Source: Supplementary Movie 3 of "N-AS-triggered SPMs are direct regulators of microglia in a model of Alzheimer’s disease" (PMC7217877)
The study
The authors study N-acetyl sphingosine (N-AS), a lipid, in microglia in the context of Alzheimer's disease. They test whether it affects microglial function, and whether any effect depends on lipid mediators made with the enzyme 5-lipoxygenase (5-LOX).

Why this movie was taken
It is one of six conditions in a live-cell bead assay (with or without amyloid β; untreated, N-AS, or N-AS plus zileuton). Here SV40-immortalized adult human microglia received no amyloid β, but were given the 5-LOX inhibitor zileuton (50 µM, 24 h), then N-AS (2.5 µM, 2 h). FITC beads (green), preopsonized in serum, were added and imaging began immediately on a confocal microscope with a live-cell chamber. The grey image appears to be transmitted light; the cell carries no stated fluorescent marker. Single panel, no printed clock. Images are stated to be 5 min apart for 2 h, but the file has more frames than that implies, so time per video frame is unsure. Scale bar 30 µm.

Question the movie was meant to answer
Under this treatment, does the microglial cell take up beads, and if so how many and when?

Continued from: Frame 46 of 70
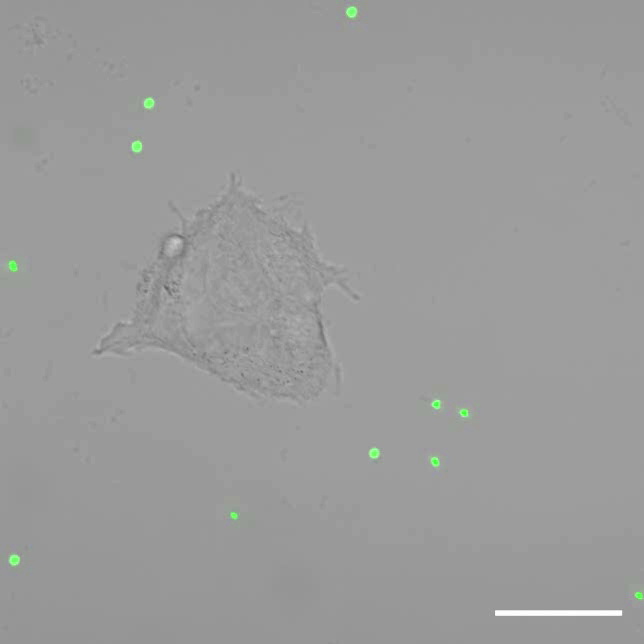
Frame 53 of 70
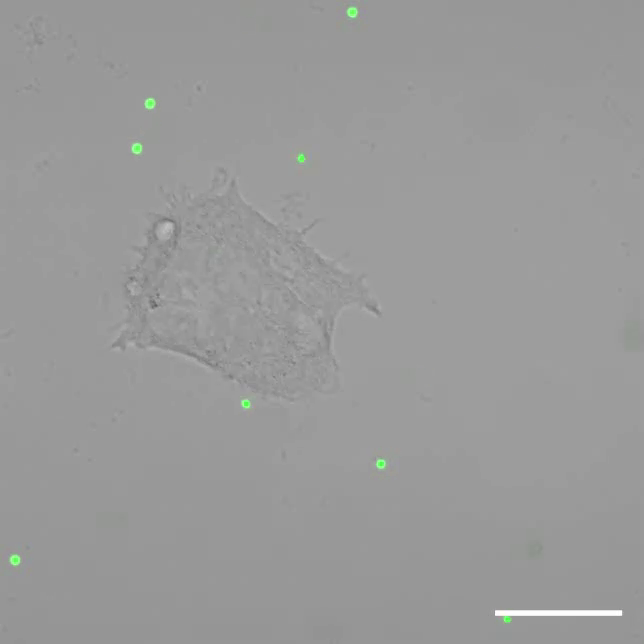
The microglia redistributes its spreading instead of committing to one front. The corner sheet that had just widened narrows to a spike and then shortens by about 5 µm, probably as adhesions fail and actomyosin draws it back. That weakens my idea that it was a delayed response to a bead. The neighbouring vacuolated edge meanwhile moves outward, carrying the large vacuole about 4 µm with it, and grows more fine spikes. On the opposite flank, the forked protrusion fills in to a broad wedge and extends about 6 µm. The edge below it bows into a smooth concave arc, as margins often do when cortical tension pulls between adhesion points.

A small clear vacuole becomes distinct again along the vacuolated edge, within the granular patch where the second peripheral vacuole had lost its outline. It is probably that same compartment re-swelling or returning to focus rather than a new macropinosome, and it carries no FITC. A faint FITC spot over the upper flank and another patch near the large vacuole are both transient. A sharp bead close to the upper spikes also disappears, with none found inside. One bead now lies about 2–3 µm off the lower margin, with no cup. Confirmed uptake remains zero.

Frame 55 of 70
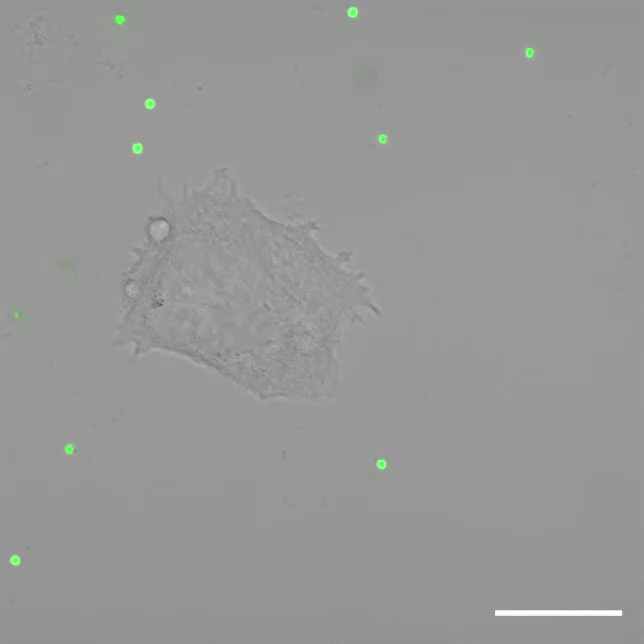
The microglia relaxes the taut notch below its wedge-shaped protrusion and spreads into it. The smooth, dark concave edge becomes a faint, fringed margin that has advanced a few micrometres at the top of the notch, probably because local contractile tension falls and actin assembly pushes out a thin lamella; a focus change could soften the edge too. Above it, the flank's single thin spike gives way to blunter, ruffle-like projections, while the wedge's tip stays in place, probably still anchored. The opposite corner frays into short spikes. Spreading therefore remains distributed, with no single leading front.

The large vacuole, about 5 µm wide, becomes rounder and bulges further at the margin. It still lacks FITC, and no opening to the outside is visible, so its discharge cannot be inferred.

The bead beside the lower margin is gone without FITC appearing in the nearby cytoplasm, another near-contact that was not retained. The cell remains active at its edge, but confirmed uptake is still zero.

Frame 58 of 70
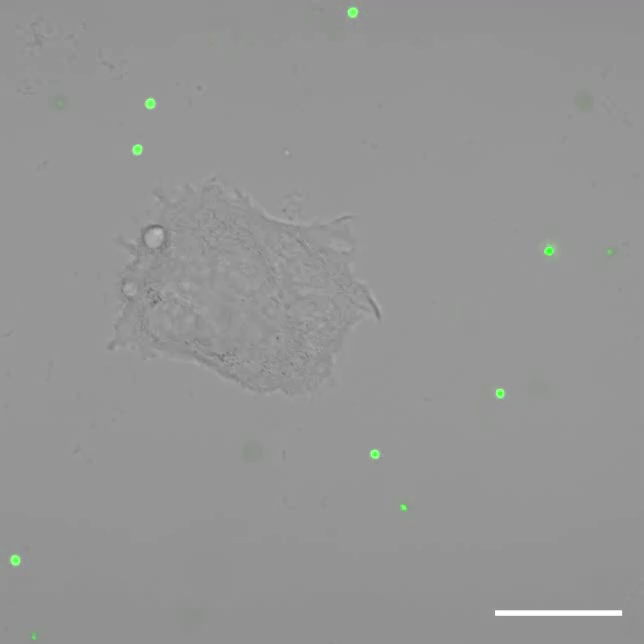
The microglia now builds its outer flank into a broad sheet. A thin spike first reaches out from the flank's upper end. Membrane then fills the gap between that spike and the anchored wedge tip, advancing locally by roughly 8 µm and replacing the blunt ruffles. Actin-driven lamella growth between two adhesion points is the likely mechanism. The wedge tip holds its position but gains a thick, dark edge, probably a folded or tensioned margin.

The opposite lower corner also extends by about 5 µm, and the taut arc beside it becomes fringed, so the cell spreads on both sides instead of polarising. A faint curved line sets the flank apart from the rest of the cell; it could be a daughter border, a fold or a stress fibre, so the outcome of division remains open.

A faint FITC patch overlies the spike as it forms, then is gone, probably a passing defocused bead. No FITC lies inside, the vacuoles persist without it, and confirmed uptake remains zero.

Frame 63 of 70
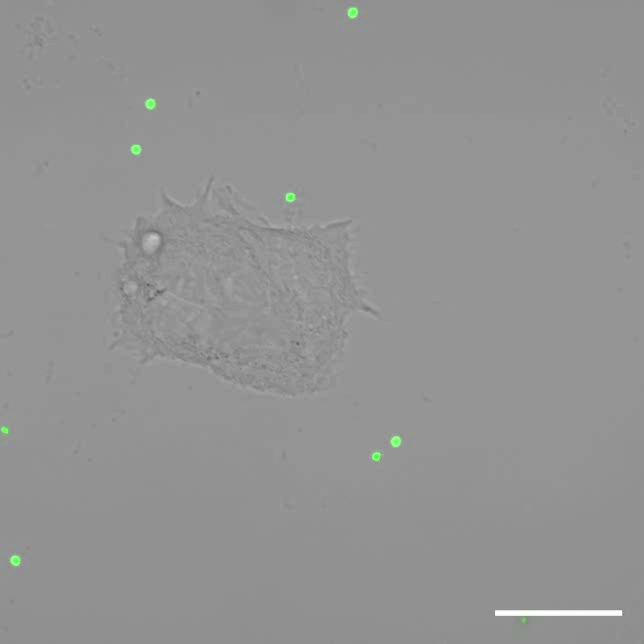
The microglia straightens its outer flank by exchanging membrane between retracting and protruding sites. The broad sheet between the flank's upper corner and the wedge first breaks into notches, so it was not yet stable, then fills in again. The wedge thins to a spike about 6 µm long with its tip still in place, while the edge below advances about 3 µm. The tip is probably a persistent adhesion left behind as the surrounding membrane redistributes.

Along the upper margin beside the large vacuole, the membrane draws back into concave arcs between longer, sharper spikes. These are more likely retraction fibres than new filopodia, though some extension could contribute.

A sharp bead arrives about 7 µm from the upper margin, beside granular material outside the cell, and stays, probably stuck there. The microglia does not extend toward it. A faint FITC patch over the upper flank appears and is gone by the current image, probably a bead passing above. Both peripheral vacuoles persist without FITC, and confirmed uptake remains zero.

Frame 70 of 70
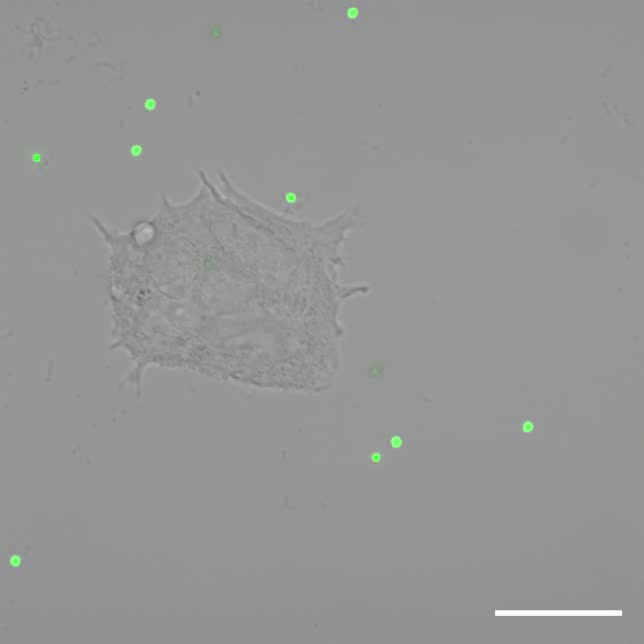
The microglia ends the movie still exploring, with no confirmed bead uptake. Its vacuolated edge advances about 2–3 µm and grows a 7 µm spike beside the large vacuole, while the opposite flank draws back by a similar amount. This is probably actin assembly on one side balanced by contraction and adhesion release on the other. The flank process forks, then its old branch disappears, so its tip was not the persistent adhesion I proposed.

A sharp bead appears at the base of that process after it has forked, but is gone by the current image, with no cup seen. A faint FITC patch now overlies the cell body about 30 µm away. It resembles defocused beads outside, so it is probably above the cell, but this last image cannot exclude uptake.

Vacuoles remain without FITC, and no daughter border is clear. Brief contacts without retention are the consistent finding, but one dividing cell cannot show whether 5-LOX inhibition or N-AS is responsible.

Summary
A microglia normally engulfs opsonized beads when Fc and complement receptors hold them and actin pushes membrane around them. Here it explored constantly but retained no confirmed bead. The 70 frames hold about 42 distinct images, so the stated 5 min spacing would give about 205 min, whereas the stated 2 h would mean about 3 min per image; times below use 5 min, with the 2 h reading in brackets. Beads touched or neared its edge from time zero, and every direct contact was lost by the next distinct image. From about 15–25 min [9–15 min] (frames 6–10) a dome rose in place over the probable nucleus. It rounded, elongated at about 65 min [38] (frame 23) and furrowed into two lobes at about 70–75 min [41–44] (frames 25–26), probably mitosis, although no chromosomes were labelled. The lobes sank into the spread sheet by about 110 min [64] (frame 38). This fits one cell dividing within its attached footprint; no second cell was seen arriving, though a hidden one is not excluded. Afterwards protrusions grew and retracted at several sites, including a corner sheet at about 135 min [79] (frame 46), without one lasting front, probably through actin assembly balanced by contraction and adhesion turnover. The movie ends with spiky, distributed margins.

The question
I count zero confirmed uptakes. Edge contacts or near-contacts (frames 1, 8, 10, 26, 33, 40, 43, 68) were not followed by a phagocytic cup or FITC carried inward. Patches over the cytoplasm (frames 5, 26) were blurred and transient, consistent with beads above the cell. The final patch (frame 70) is unresolved because no later image follows. Lasting bead retention is visible by this imaging: in the companion movie of N-AS alone, beads stay with the cell, within its outline, for up to 30 images, while the untreated cell, like this one, holds none. That is the direction expected if 5-LOX products support the N-AS effect. However, with amyloid β the N-AS plus zileuton cell does keep a bead, retention is not proof of internalization, and each movie shows essentially one cell. One focal plane also cannot exclude a bead taken out of focus. Few beads came close here and the cell probably divided, so no effect can be assigned to 5-LOX from this movie.

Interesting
1. The cell probably entered mitosis while its sheet stayed spread (frames 6–38), then showed no clear daughter border. Furrowing is likely; completed cytokinesis is uncertain. A neighbour in the untreated movie also rounds and furrows, so division is not peculiar to this treatment. A regressed furrow would leave one binucleate cell, but without infection only about 1% of J774 macrophage mitoses failed to separate (PMC3430961). Live DNA and membrane dyes with z-stacks would distinguish these. Comparing uptake in mitotic and interphase cells would test whether division lowers it.

2. Two FITC-free vacuoles sat at the margin from the first frame. One persisted to the end, about 4 µm wide when sharp at frame 11 and roughly 5 µm later; its partner lost its outline around frames 36–50 and probably reappeared by frame 53. Their persistence is fairly certain; their identity is not. They could be macropinosomes or swollen endosomes, and could reflect culture or drug stress; the N-AS-alone cell carries far larger clear compartments. Dextran, Rab5 and LAMP1 markers, with vehicle and single-drug controls, would test this.

3. Beads arrived without being held, which could mean weak receptor binding or simply poor contact. I am fairly sure of the brevity, not the cause. Faster 3D imaging, receptor blockade and unopsonized beads, measuring dwell time in every condition, would separate binding from engulfment.

